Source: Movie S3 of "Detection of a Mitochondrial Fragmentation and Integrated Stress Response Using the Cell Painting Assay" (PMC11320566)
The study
The authues profile thousands of small molecules in human U-2OS osteosarcoma cells with the Cell Painting assay, which stains several cell compartments and compares the resulting morphological profiles. They follow up selected compounds to learn how these affect mitochondria.

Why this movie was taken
It follows the mitochondrial network live in cells given 2 µM GSK-J4, an inhibitor of the histone demethylases JMJD3/KDM6B and UTX/KDM6A that can also chelate metal ions. Companion movies show a 0.5% DMSO control and 30 µM ciclopirox. One day before treatment, cells received CellLight Mitochondria-GFP BacMam 2.0, so green reports mitochondria; no other structure is labelled. Single panel, confocal microscope (Leica SP5), 37 °C and 5% CO2. The printed clock runs from 00:00 to 23:35, read as hours:minutes because recording lasted about 24 h; 285 frames implies roughly 5 min per frame. No scale bar is visible in the frames supplied.

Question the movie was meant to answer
Does the mitochondrial network change during about 24 h with GSK-J4, and if so, how and when?

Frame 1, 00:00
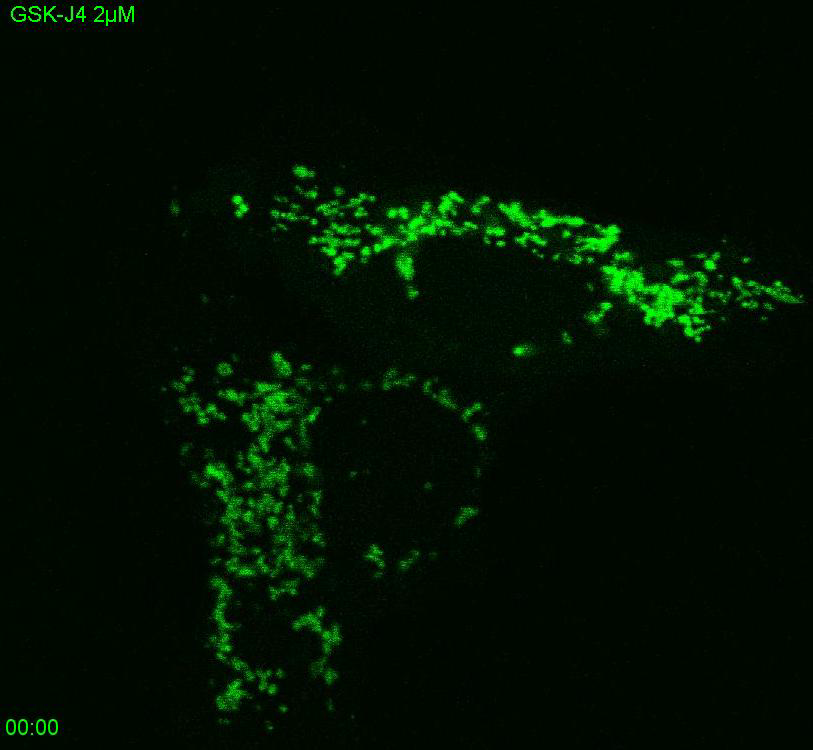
Two U-2OS cells, probably the only labelled ones here, show their mitochondria through GFP fused to a mitochondrial targeting sequence, which sends the protein into the matrix. Mitochondria normally keep changing shape: mitofusins and OPA1 join them into tubules, DRP1 divides them, and motors carry them along microtubules. Their form follows the balance of these activities and tends to shift with respiratory state and stress.

GSK-J4 is an ester prodrug that cell esterases convert to an acid, which occupies the iron-containing active site of KDM6 demethylases. It could therefore reach mitochondria slowly, through altered transcription, or through metal chelation, since respiratory complexes need iron for haem and iron-sulfur clusters. In other cells it activates HRI, a kinase that senses mitochondrial stress (PMC7907191).

At the start, the mitochondria are mostly short rods and grains. Most cells in the companion DMSO and ciclopirox movies carry long connected tubules at the same clock time, so optical sectioning alone is a poor explanation. Either the drug had already acted before the clock started, or these two cells were already stressed. The mitochondria crowd along one side of each large, unlabelled oval, most likely the nucleus, and in the upper cell they extend into a tapering process. That cell's stronger signal probably reflects greater BacMam expression. Because the network is punctate from the first frame, later short mitochondria alone cannot date a drug effect.

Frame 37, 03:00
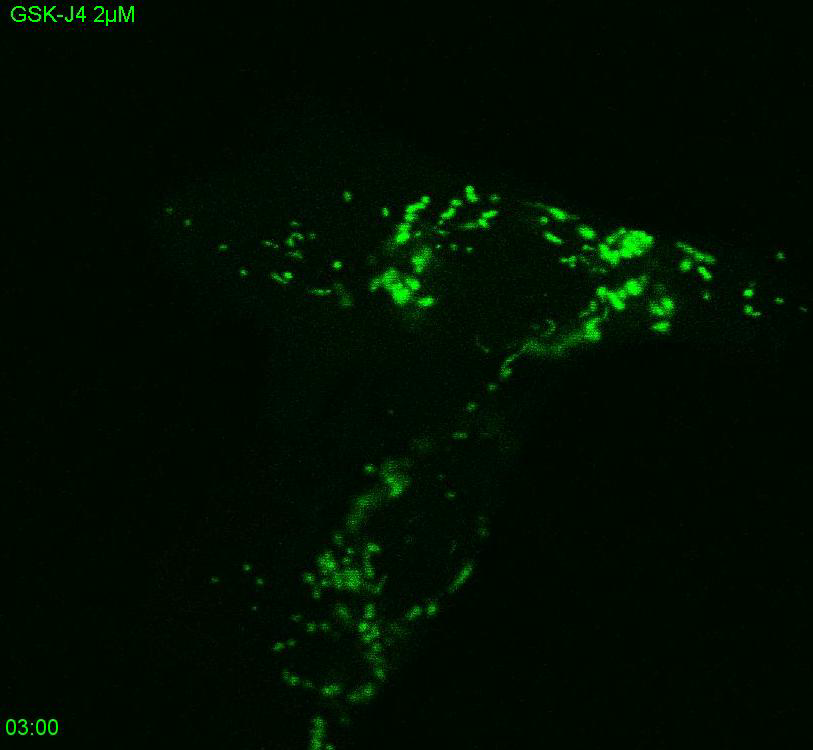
The lower cell pulls in one whole margin within a single five-minute interval, between 00:25 and 00:30. Its mitochondria swing inward with it, its nucleus becomes narrow and elongated, and a dark gap opens where that corner had been. The neighbour stays in place, so this is a retraction, probably adhesions letting go under actomyosin tension, and not stage movement.

The upper cell first shows more slender rods and short tubules at about 00:20 to 00:35. Thereafter its mitochondria become fewer and stubbier, and by 03:00 separated grains and thick clumps flank the nucleus. Fission outpacing fusion would fit. However, from about 01:15 this cell also spreads a thin, haze-filled lobe away from its tapering process, and by 02:45 thin cytoplasm fills the gap between the cells, so flattening or mitochondria leaving the optical section could also lower the count.

From about 02:30, the upper cell gathers mitochondria along its edge facing the neighbour; by 03:00 a beaded file spans the gap, probably along microtubules in a process whose owner is unclear. A gradual change over hours fits either metal chelation or early transcriptional effects, and migration or imaging stress remains possible.

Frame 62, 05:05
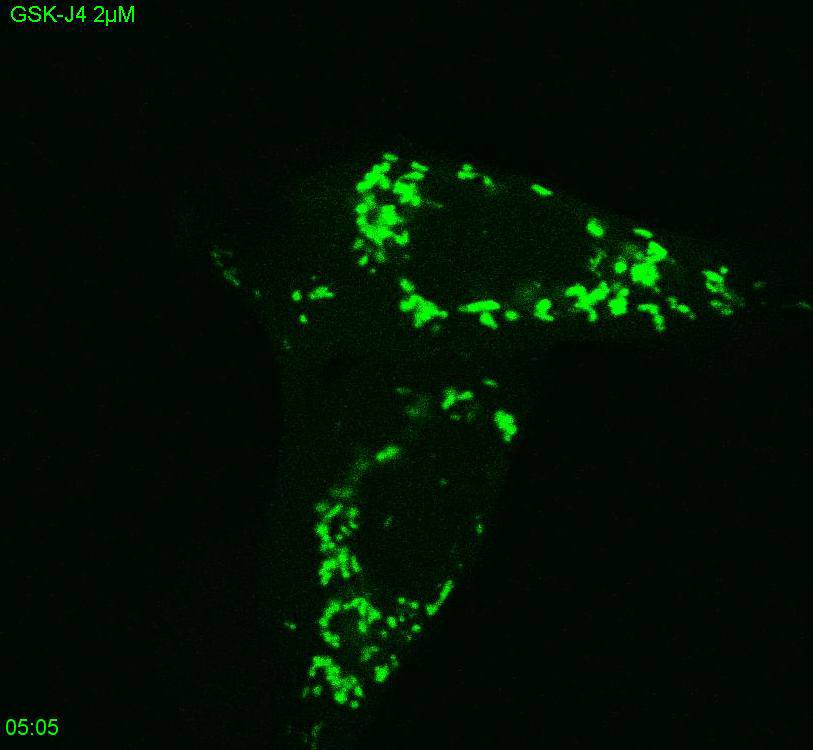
The upper cell draws its mitochondria in around the nucleus and empties its broad lobe, although the lobe itself only narrows and its far tip stays roughly in place. The outlying grains in that lobe dwindle from about 04:25, while short, thick rods collect at both nuclear ends and along the side facing the neighbour. Microtubule-based transport toward the cell centre would explain this better than retraction of the edge. The beaded file between the cells loses its continuity between about 03:30 and 03:50, so it was transient. In the lower cell, mitochondria form an arc over the nuclear end facing the neighbour by 04:45.

Mitochondria in both cells are brighter and sharper from 04:35, just after an image missing at 04:30, so refocusing probably contributes; many looked blurred around 03:40 to 04:00. Their recovery suggests the earlier thinning was partly optical, not lasting loss. The faint soluble haze, by contrast, has begun a slow, steady rise in both cells, about 40% in the upper nucleus since 03:30, which fits continuing BacMam expression or less complete import.

Between the cells, a dark slit appears from about 03:15, where two cell edges meet without sealing. The mitochondria remain short and separate, with no long network re-forming; perinuclear clustering fits mild stress, but also ordinary shape change.

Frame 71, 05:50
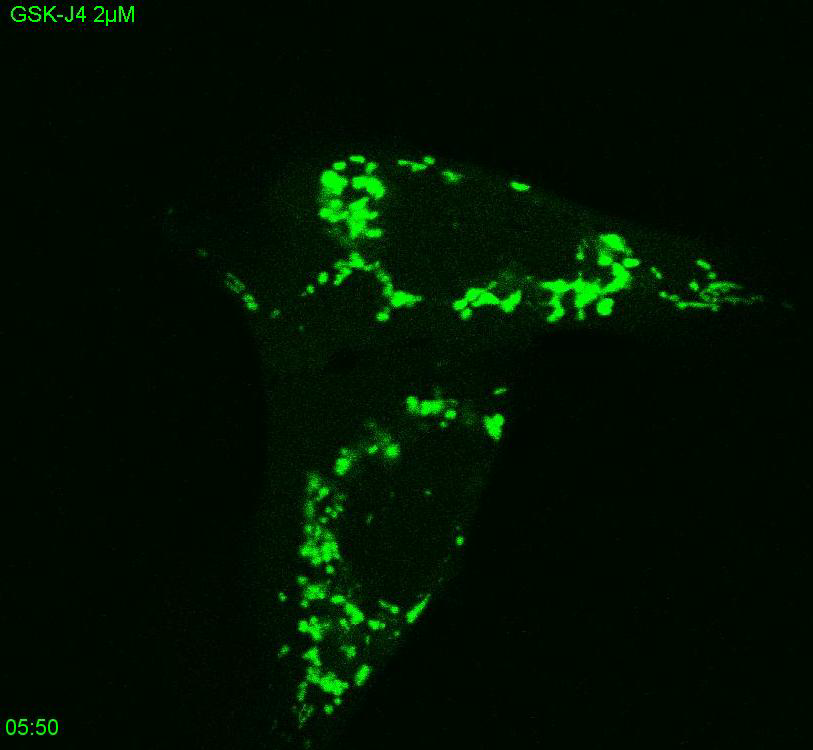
The upper cell gathers more of its mitochondria into compact groups beside the nucleus, while those in its tapering process look slender. Along the side facing the neighbour, separate thick rods draw together, and by 05:50 they form irregular, branched-looking clumps. Transport and tethering could bring them into contact, or some may have fused; matrix GFP at this resolution cannot tell these apart. The thin rods in the process lie along its axis, as expected for organelles on parallel microtubules, so any swelling is not uniform within the cell.

In the lower cell, an open arc of mitochondria near the nuclear end away from the neighbour breaks up into scattered grains by about 05:30. Fission or simple dispersal would explain this. Neither cell has switched wholesale to fragmentation or fusion. A few mitochondria persist at the far tip of the upper cell's narrowed lobe.

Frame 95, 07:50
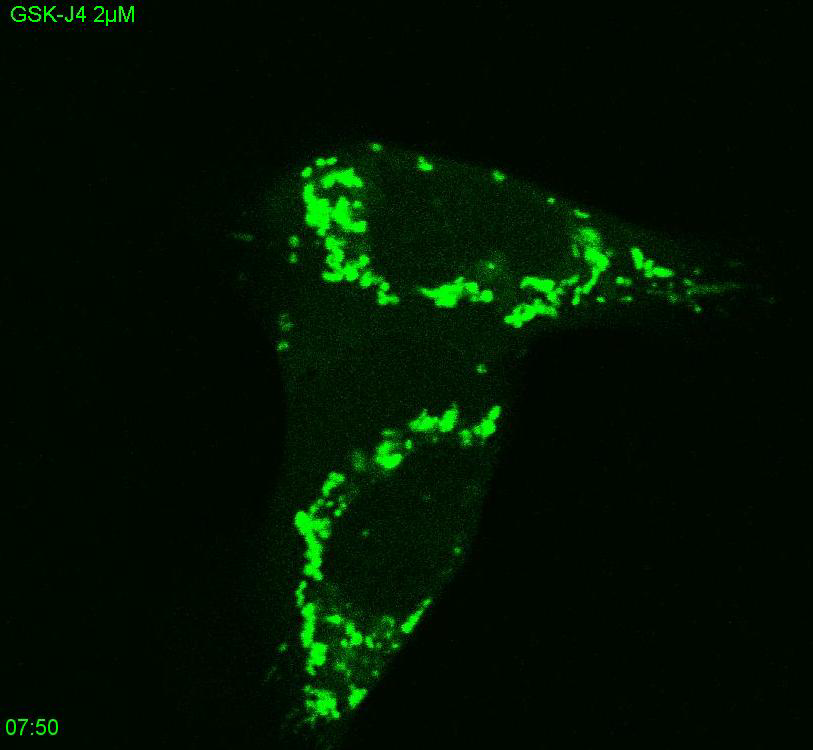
The cells draw their mitochondria into narrower bands around the nuclei, without rebuilding a tubular network. In the lower cell, scattered grains along one nuclear flank close up gradually from about 06:50 into a nearly continuous, beaded chain by 07:50. Dynein-driven transport, or narrowing of the surrounding cytoplasm, could align them; the beading suggests contact more than fusion. The upper cell loses most of the grains leading into its broad lobe, whose concave margin moves inward modestly.

In the tapering process, parallel slender rods persist to about 07:10, then give way to short grains and one faint streak. Fission is plausible, but so is rods leaving the optical section.

The soluble haze rises by about half in both cells over these two hours. Because matrix import needs membrane potential, this could mean weakened import, but continuing GFP expression explains it too.

The haze drops across a faint curved line between the nuclei, brighter on the upper cell's side, with narrow dark slits along it. This is the border of two tightly apposed cells carrying different amounts of reporter.

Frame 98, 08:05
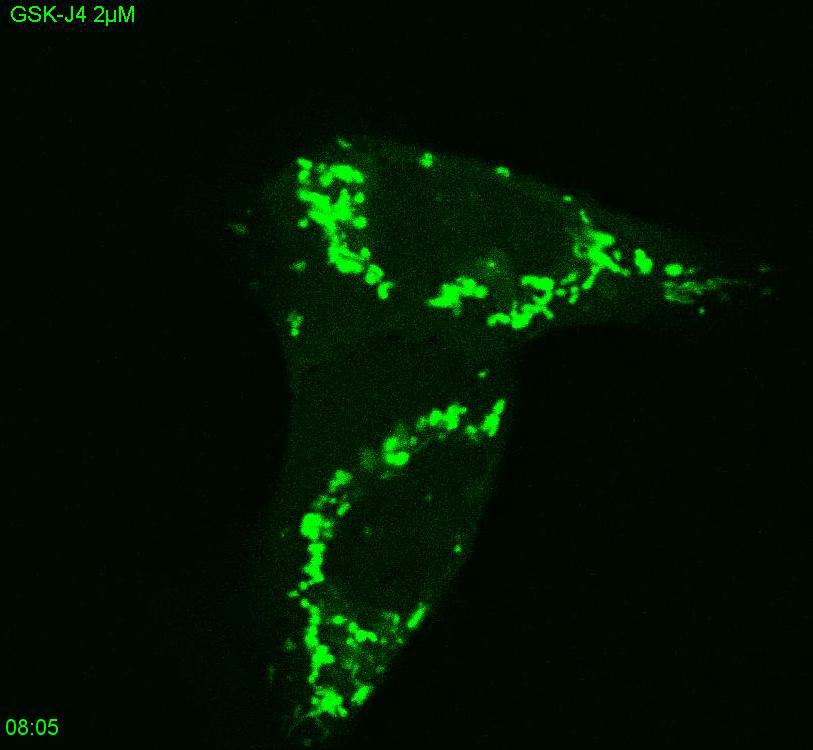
The upper cell's mitochondria keep changing shape and contacts within minutes, so motility and remodelling are still active about eight hours into recording. Beside its nucleus, one clump passes from a flat bar through a compact mass and an arch to a slanted group, while the curved band at the base of the tapering process becomes a branched tangle by 08:00. Sliding and tethering explain this as well as fusion would. Near that base, elongated organelles give way to two rounded bodies; shortening or swelling is possible, but so is a rod tilting out of the section.

Faint slender strands reappear farther along the process, so their earlier loss was at least partly optical or transient rather than lasting fission.

The lower cell's beaded chain mostly holds, suggesting a fairly stable arrangement. The dark slits along the border between the cells persist, probably marking places where the two apposed edges do not meet.

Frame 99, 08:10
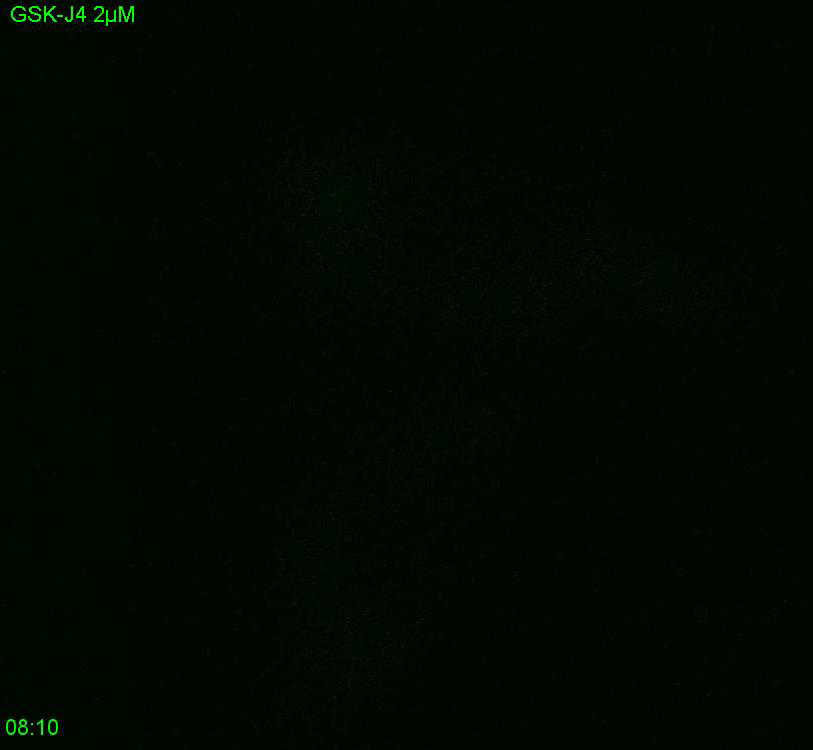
Nothing here shows that the mitochondria themselves have changed: the GFP signal almost vanishes from both cells within one five-minute interval, most probably because the focal plane slipped off them. The faint remaining signal still follows the earlier arrangement, with a patch beside the upper nucleus, a band toward the tapering process and a weak track along the lower cell, so the labelled mitochondria probably remain roughly in place. Its blurring favours defocus over lower illumination alone, though noise and compression could also erase detail.

Biological causes fit poorly. Fission would redistribute matrix GFP rather than remove it, and depolarization would block new import without quickly emptying protein already inside. Membrane rupture should spread GFP into the cytosol, yet the haze fades too; simultaneous lysis or detachment of both cells is possible but unlikely given the preserved pattern. Fission, fusion and drug response cannot be judged at this moment. Recovery of sharp mitochondria in similar positions would confirm an optical loss.

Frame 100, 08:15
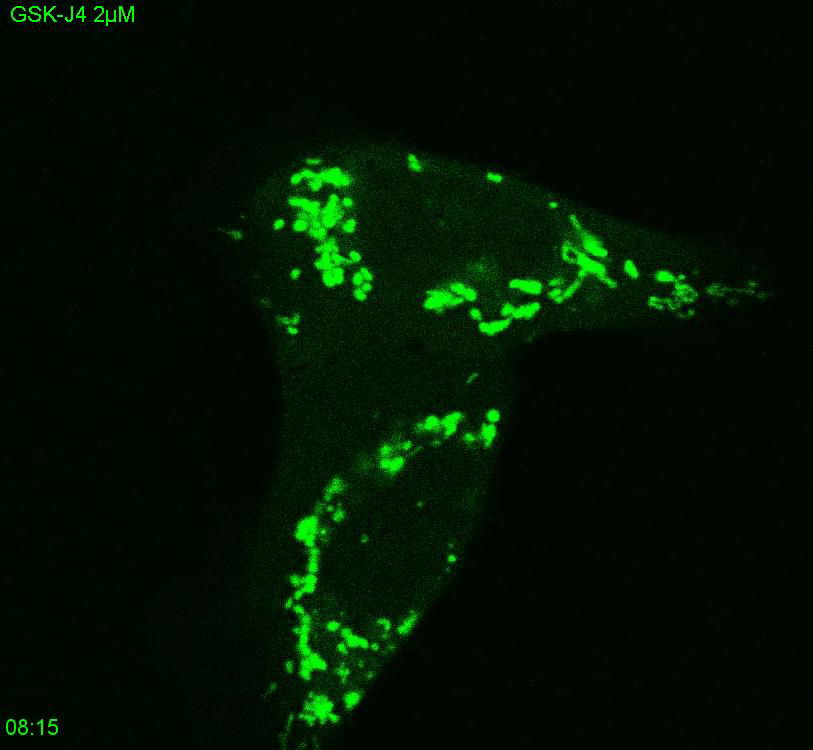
The labelled mitochondria came through the dark interval intact: matrix GFP is sharp again at 08:15, with the clump beside the upper nucleus, the curved band toward the tapering process and the lower cell's beaded chain all roughly where they were. Lysis, detachment or membrane rupture would not reverse within five minutes, so the loss was optical and says nothing about GSK-J4.

The network is still mostly short and separate, but not uniformly fragmented. Thick, blunt rods lie beside the upper nucleus, while the base of the process holds a branched group with thin arms, and small loops lie farther along. The loops may be curled tubules or ring-shaped mitochondria, which in other cells can form under oxidative stress or depolarization; grains crowded together could look similar.

The haze still drops across a faint curved border between the nuclei, with dark slits along it, so the two cells also keep their separate soluble pools.

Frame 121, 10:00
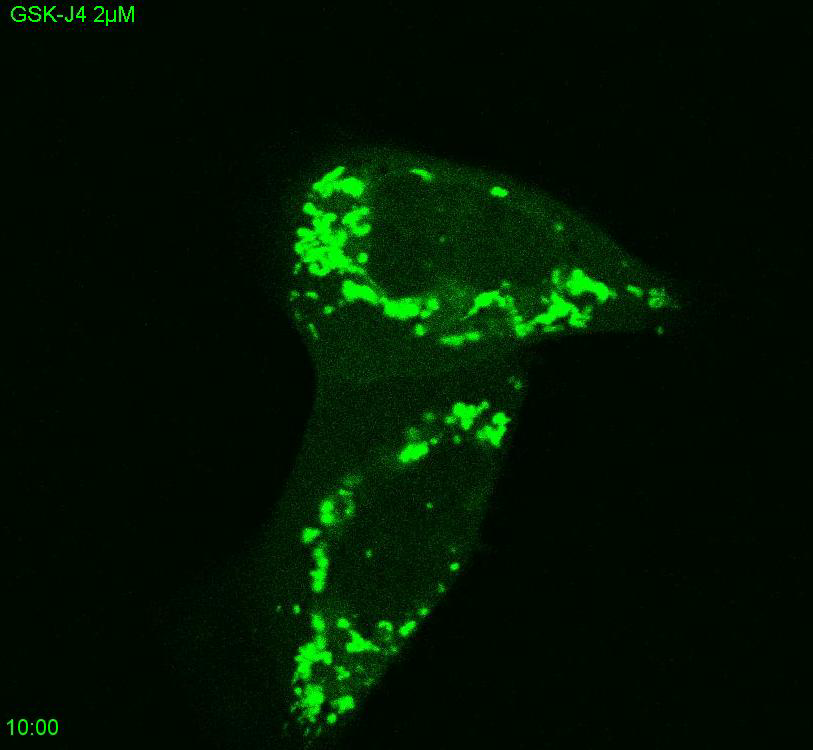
The upper cell pulls in its tapering process and packs its mitochondria closer to the nucleus. Most of the shortening comes between 08:50 and 09:10, and the slender organelles and loops farther out give way to a dense group at the process base. Actomyosin contraction or loss of adhesion could drive the retraction, carrying mitochondria passively, although dynein transport may contribute. The opposite lobe also narrows.

Along the nuclear side facing the neighbour, mitochondria bridge an open gap by 08:50 and form a nearly continuous, lumpy band by 10:00. Crowding into less cytoplasm explains this without extensive fusion, while the thick, blunt outlines are compatible with some swelling.

The lower cell does not contract, but its mitochondrial arc breaks: from about 08:25 the chain on the nuclear flank thins, and by 08:45 a lasting gap separates it from the group at the nuclear end facing the neighbour. Transport of grains out of the gap, or their loss from the section, would explain this.

The soluble haze rises by about 60% in the upper cell and about 30% in the lower. Thickening could add to the upper cell's rise, but the lower cell's shape hardly changes, so continued GFP expression or weaker import is more likely. The step in haze between the nuclei sharpens from about 09:10.

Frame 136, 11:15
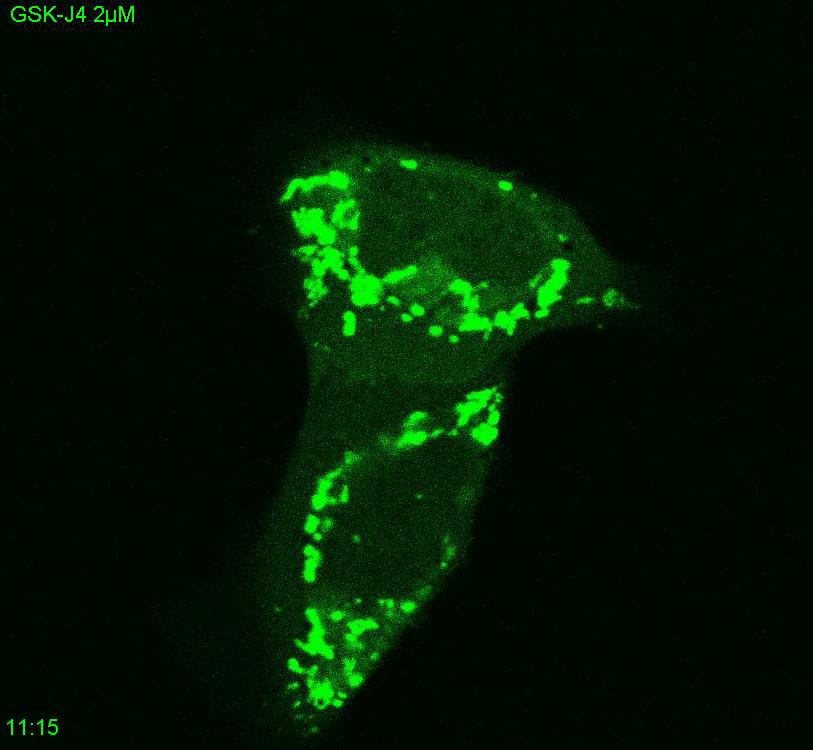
The upper cell continues to shorten its tapering process, now slowly, while its mitochondria settle closer around the nucleus. The group at the process base turns from a loose cluster into a curved band hugging that nuclear end, mostly between 10:25 and 11:00, as retraction or inward transport would produce. Along the side facing the neighbour, the nearly continuous band of 10:00 separates into blunt rods and clumps by 10:25. That reversal supports crowding and contact over lasting fusion, although fission of joined organelles could look alike.

Among these clumps, a diffuse GFP patch beside the nucleus becomes clearer by 10:40 and persists. It may be thick cytoplasm around the centrosome and Golgi, or mitochondria just outside the section; retained, unimported GFP is possible but less specific.

The lower cell's flank chain splits into a few separate clumps by about 11:00, while its mitochondria at the two nuclear ends mostly keep their arrangement. Its soluble haze stays weaker than the upper cell's across the sharp step at their border. Neither cell rebuilds long tubules.

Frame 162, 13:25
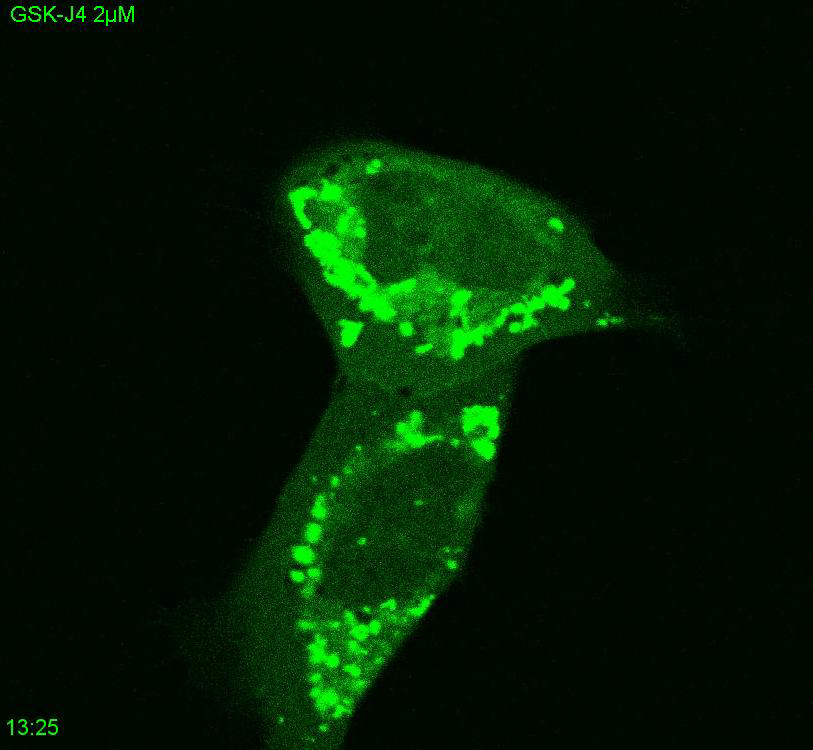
The two cells' mitochondria now diverge in form. In the lower cell, the clumps along the nuclear flank, already separate at 11:30, round up into a short row of distinct, blob-like bodies by 13:25, and the group at the far nuclear end loses its short rods and becomes mainly round grains. Rounding with mild swelling, after fission, would fit. The grains stay sharply focused, so defocus explains this poorly, though rods turned end-on could contribute. In the upper cell, a lacy group of rods instead packs into a thick, nearly continuous band, while the curved band at the process base straightens into a beaded line by 13:05; crowding still explains this without fusion.

Cytosolic and nuclear haze rises by about half in both cells, and the diffuse patch beside the upper nucleus broadens. Continued expression or weaker import could raise the haze; since both cells gain by a similar factor, local thickening is a poor explanation. The patch's localization favours thick cytoplasm or out-of-focus mitochondria. Small round spots without GFP, probably vacuoles, appear beside the lower flank's mitochondria from about 11:50, and dark gaps open along the cell border from 12:40.

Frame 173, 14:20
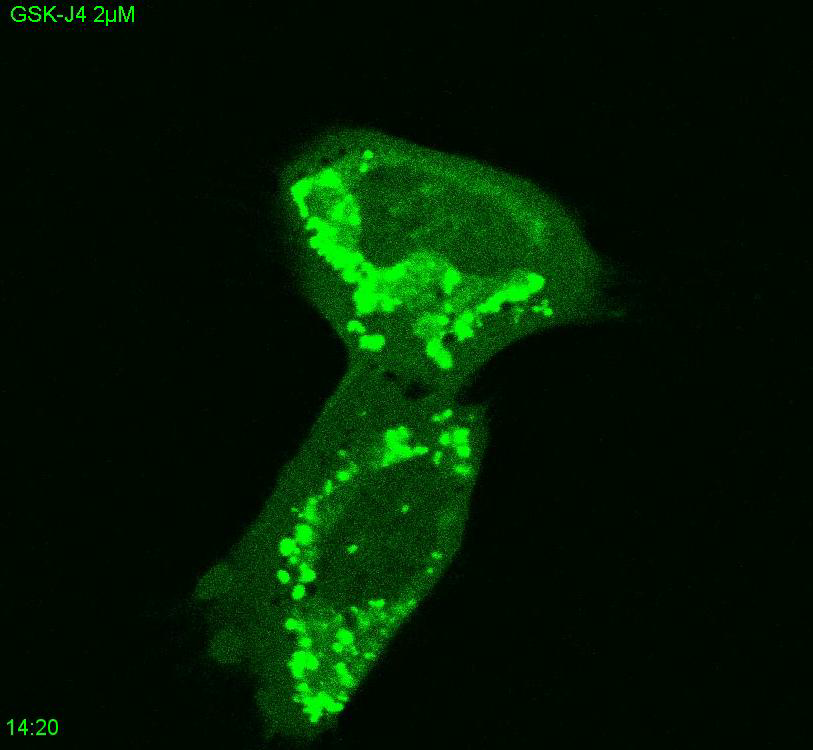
The two cells are pulling partly apart, and the lower one is contracting. Dark gaps along their shared boundary enlarge from about 14:00, and by 14:20 a notch opens at one margin, which strongly supports two apposed cells. The lower cell's faint broad lobe also draws in, and by 14:20 its edge carries rounded, haze-filled bulges without visible mitochondria. These look like blebs, where actomyosin pressure pushes out membrane detached from the cortex. They could also be retracting lobes. Early apoptosis is possible, but neither nucleus has visibly shrunk or broken up.

The lower cell's compact mitochondrial ring nearest the notch loosens after 14:00 into separate grains, by fission or by release of clustered organelles as the edge deforms. In the upper cell, an isolated clump rounds up by 13:45, then resolves into two bodies by 14:10. The main perinuclear band persists, and its process shortens further. Matrix GFP stays concentrated in the mitochondria, so there is no wholesale matrix leakage.

